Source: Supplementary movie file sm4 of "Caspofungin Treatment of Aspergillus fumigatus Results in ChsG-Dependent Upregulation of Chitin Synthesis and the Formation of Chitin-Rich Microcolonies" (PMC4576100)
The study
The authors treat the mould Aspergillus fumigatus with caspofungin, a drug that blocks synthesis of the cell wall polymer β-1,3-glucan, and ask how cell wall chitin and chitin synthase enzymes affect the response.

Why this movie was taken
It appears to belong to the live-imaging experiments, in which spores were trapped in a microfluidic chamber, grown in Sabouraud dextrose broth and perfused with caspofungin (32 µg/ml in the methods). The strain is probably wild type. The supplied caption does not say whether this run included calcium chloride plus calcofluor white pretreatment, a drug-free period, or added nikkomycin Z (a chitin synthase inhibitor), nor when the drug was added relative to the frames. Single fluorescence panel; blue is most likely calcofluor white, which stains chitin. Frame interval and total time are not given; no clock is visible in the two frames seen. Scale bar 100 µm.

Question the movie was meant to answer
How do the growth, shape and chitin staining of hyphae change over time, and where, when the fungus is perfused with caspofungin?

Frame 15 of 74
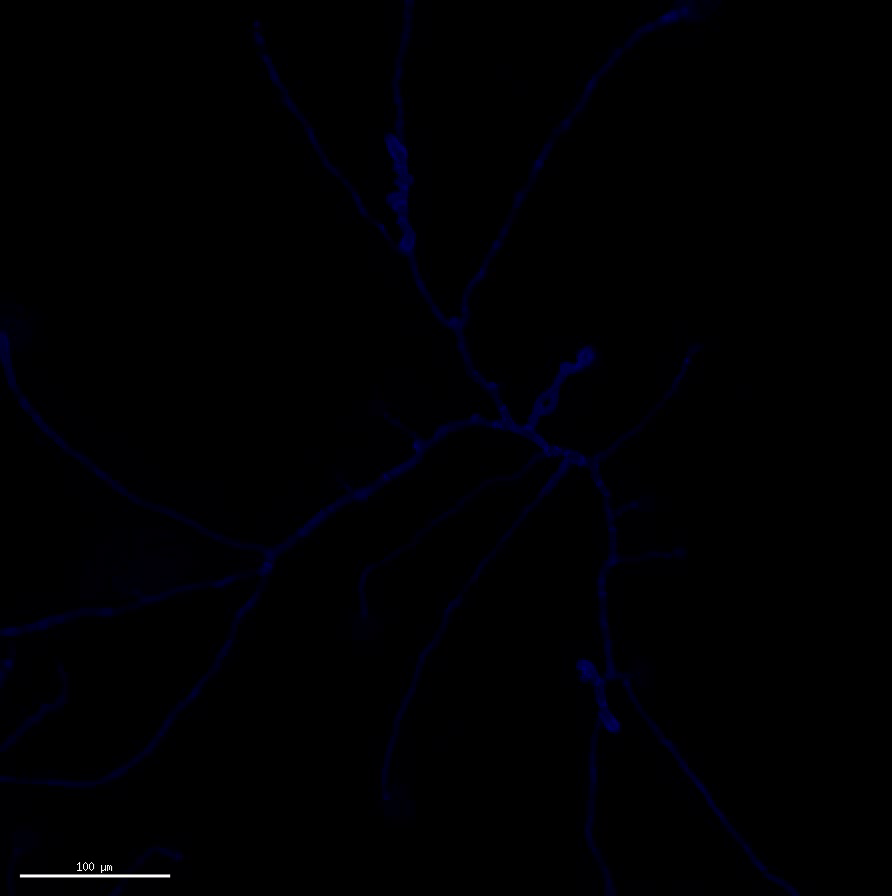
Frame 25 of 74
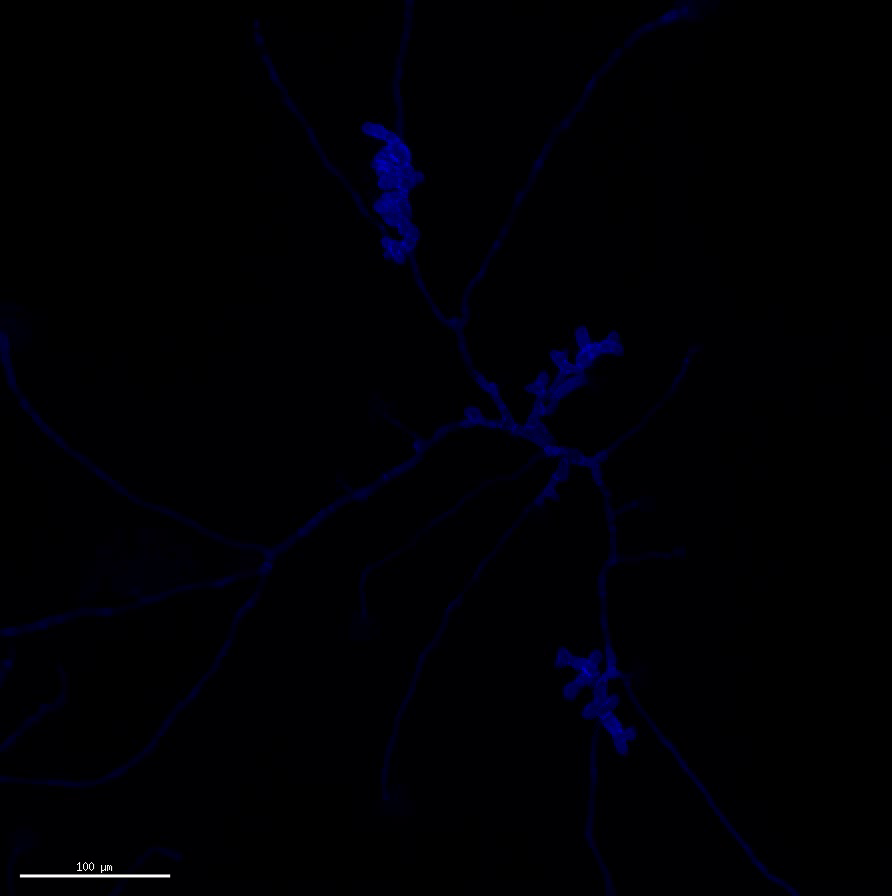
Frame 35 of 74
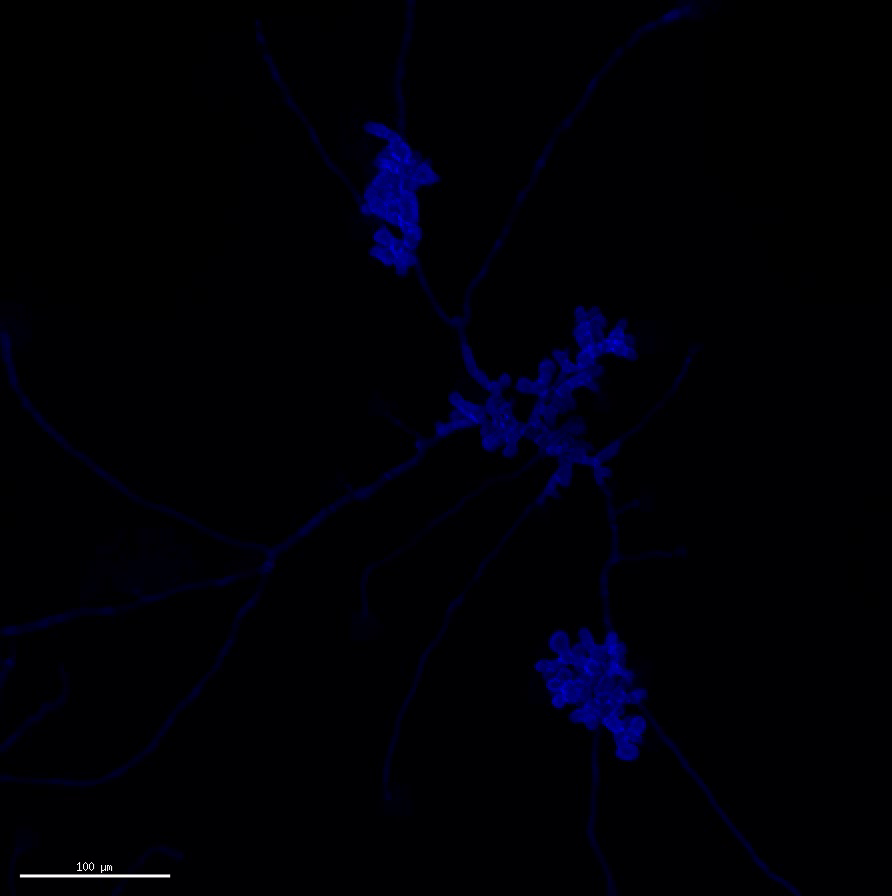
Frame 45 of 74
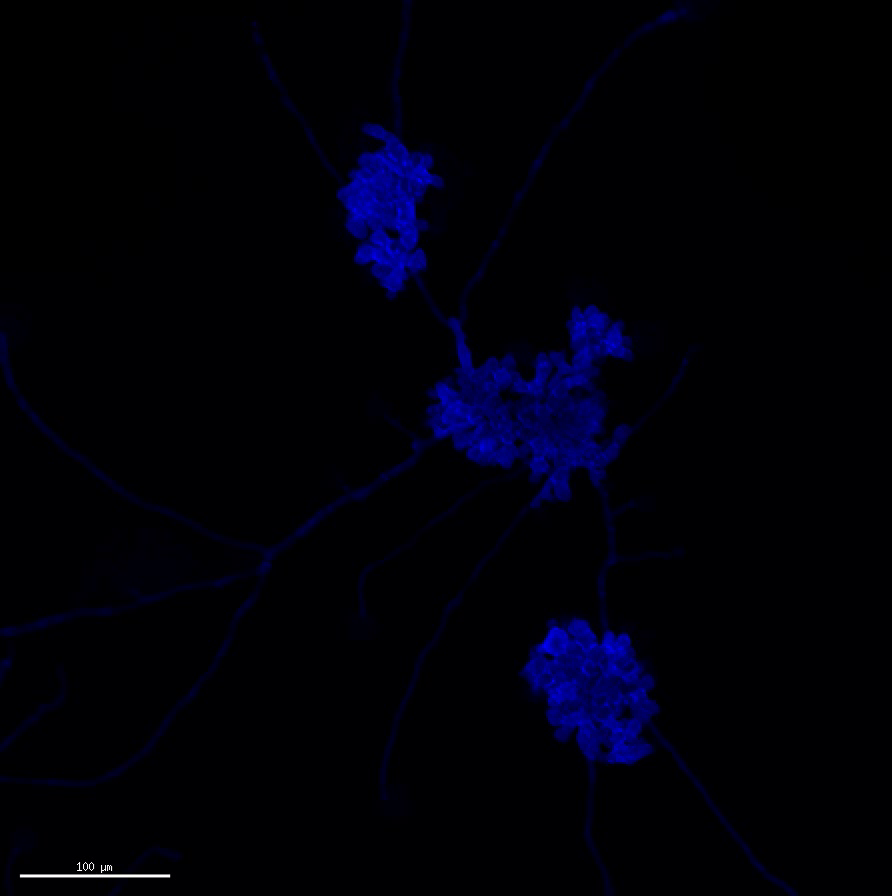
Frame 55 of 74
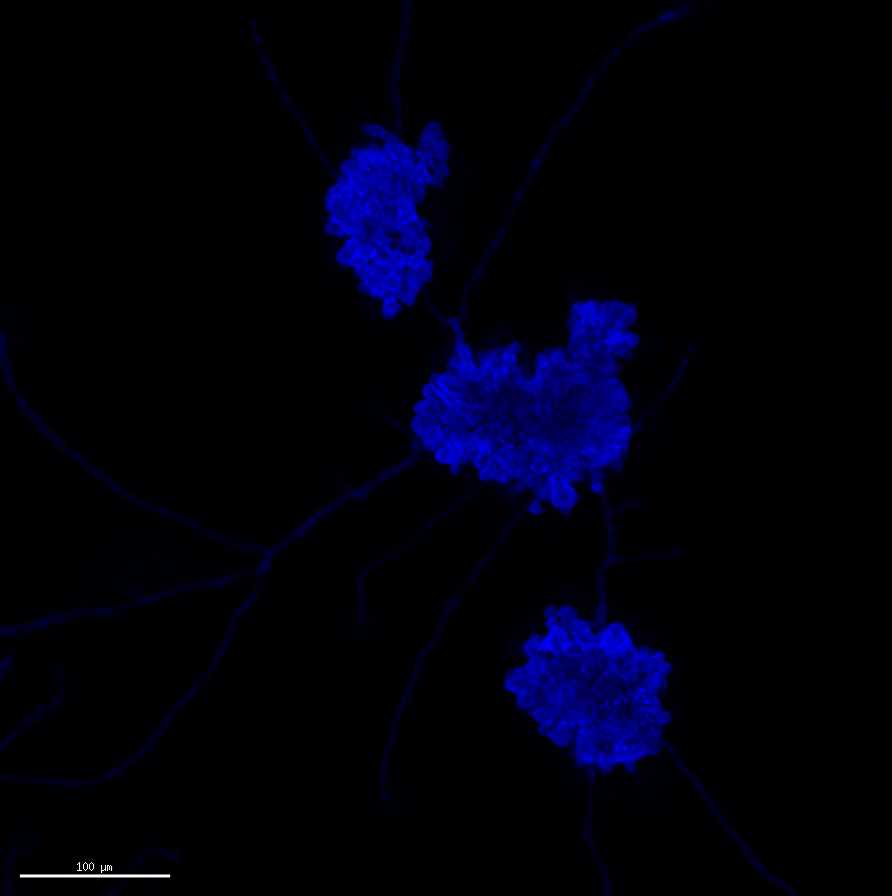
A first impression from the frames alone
A tip running along an old hypha stays single and polarised, while free tips of the same age stall and branch. Seen: a thick, strongly stained tube advances along this hypha at about 3 µm per frame, mostly unbranched, while the adjacent axis growth becomes lobed. It reaches the fork by about frames 36-40, does not visibly pass it, then widens. Known: regrowth into or around lysed compartments occurs in this species under echinocandins. Inference: if the tube is inside, the old glucan-containing wall may act as an external corset that carries turgor and suppresses ballooning and branching. The stop could mark a septum or a change in tube geometry. This would mean polarity machinery still works and the main failure is mechanical.

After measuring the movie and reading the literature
Regrowth along dead hyphae swells, then stalls
Under a drug that weakens the cell wall, four new fungal tubes in one colony ran along old threads of the same fungus and all four stalled; the three whose width was measured swelled behind the tip, so the old wall does not keep them slim.

The decisive test, whether the tube lies inside the old wall, cannot be run on these movies, and branching was judged only by eye. With that limit, the observation is half right and the proposed corset does not survive.

When caspofungin bursts Aspergillus tips, some regrowth follows the old hyphae. I checked one such tube in the calcofluor movie and in sm3, which is DIC of the same field. The tube is real: a single bright tip moves at 2.74 um per frame (r2 0.98) from about frame 19 to the fork at 40-42 and stops there.

Before stalling, four tubes along old hyphae ran at 1.85-2.74 um per frame and five free tips at 1.31-1.94; the former are faster in 19 of 20 pairs. But this is one colony, the segments were chosen by eye, and once the stalls are included the other three average only about 1.1-1.6. All four along-hypha tubes stalled, against two of four longer-tracked free tips. The contrast between a tube that keeps going and free tips that stall is therefore not general. Two of the other tubes ended in a bulb or balloon.

Width argues most strongly against the corset. In three of three tubes measured, stain width grew behind the moving front, in the focal tube from 4.8 to 8.3 um in eight frames. The swelling precedes the stop. The narrow front matches the old hypha in only one of three tubes, and the match is partly built in because the old wall contributes to the signal at threshold. Free tips also widen, so the old wall need not explain the profile.

After the stop the focal tube narrowed from 9.05 to 8.29 um between frames 42 and 43, brightened with nearly unchanged total stain, and became crinkled in DIC, while neighbours did not change. Loss of turgor is my inference from one event; no debris was seen at the fork.

The independent movie sm2 shows one unbranched run along an old hypha, then bursting on exit. A second tube in the same place branched sideways, and the first ended beside a flattened older wall, which leaves inside versus alongside open.

The source paper already shows this field in Fig 3 and names intrahyphal hyphae in Figs 1 and 3. PMC12884456 reports the same behaviour in a similar device, and PMC11069582 describes growth into or around lysed compartments. What remains new is a small set of speed, width and stall numbers. Moreno-Velasquez 2017 could not be opened and may contain them.

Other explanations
1) Outside, contact-guided tube, about 20 %. For: bulge to one side, side-by-side end state in sm2. Against: no early widening of the pair at the focal front, weak because of threshold bias.
2) Re-staining of a living old hypha without a new tip, about 5 %. Against: rounded tip and lobes in DIC at the same places.
3) Ordinary tip taper followed by maturation, no role for the old wall, about 40 % as explanation of width. For: free tips widen too, 3 of 3. Against: along-hypha fronts are narrower (4.8-5.7 against 6.7-7.7 um), though thresholds differed.
4) Speed difference is selection of paths and pre-stall segments, about 45 %. For: it disappears when stalls are included; one tube is slower than one free tip. Against: 19 of 20 pairs before the stall.
5) Stop by septum or geometry about 50 %, by tip lysis at the fork about 30 %. DIC shows a dark cap and round body from frames 40-42; untested.
6) Compression or display artefact at frame 43: not supported, since neighbours are stable and DIC agrees.

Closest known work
Nearest opened: PMC4576100 (source) names intrahyphal hyphae in this same run. Next: PMC12884456 (passages opened), A. fumigatus in caspofungin microfluidics: intrahyphal tips from the apical septum growing past the lysis site. Left as new: only the speed, width-against-time and stall numbers for these tubes.
PMC11069582 (passages opened): tips grow into or around lysed compartments; stubby branched microcolonies; no such measurement seen.
PMC8092280 (passages opened): hyphae in rigid 1 um channels without drug; some species stop inside or swell after leaving.
PMC3334906 (passages opened): tip lysis; no extension beyond the debris seen.
PMC13321839 (keyword search): reference-list hits only.
PMC5610538 (Moreno-Velasquez 2017, regenerative intrahyphal growth): could not be opened; may already contain rates.

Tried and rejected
The contiguous front tracker jumped at stain gaps and was replaced by arrival-time fits. The top-cluster path missed the old hypha. The left tube's width baseline is noisy (7.1 um). Free-tip widths are inflated by merging lobes after about 2 frames. The printed output of a check was cut off, so its separate old-hypha null and free-tip rows beyond the start are not used. The lower tube's width was not summarised. Frame times could not be converted to hours. Persistent corset: rejected. "Widens after the stop": rejected.

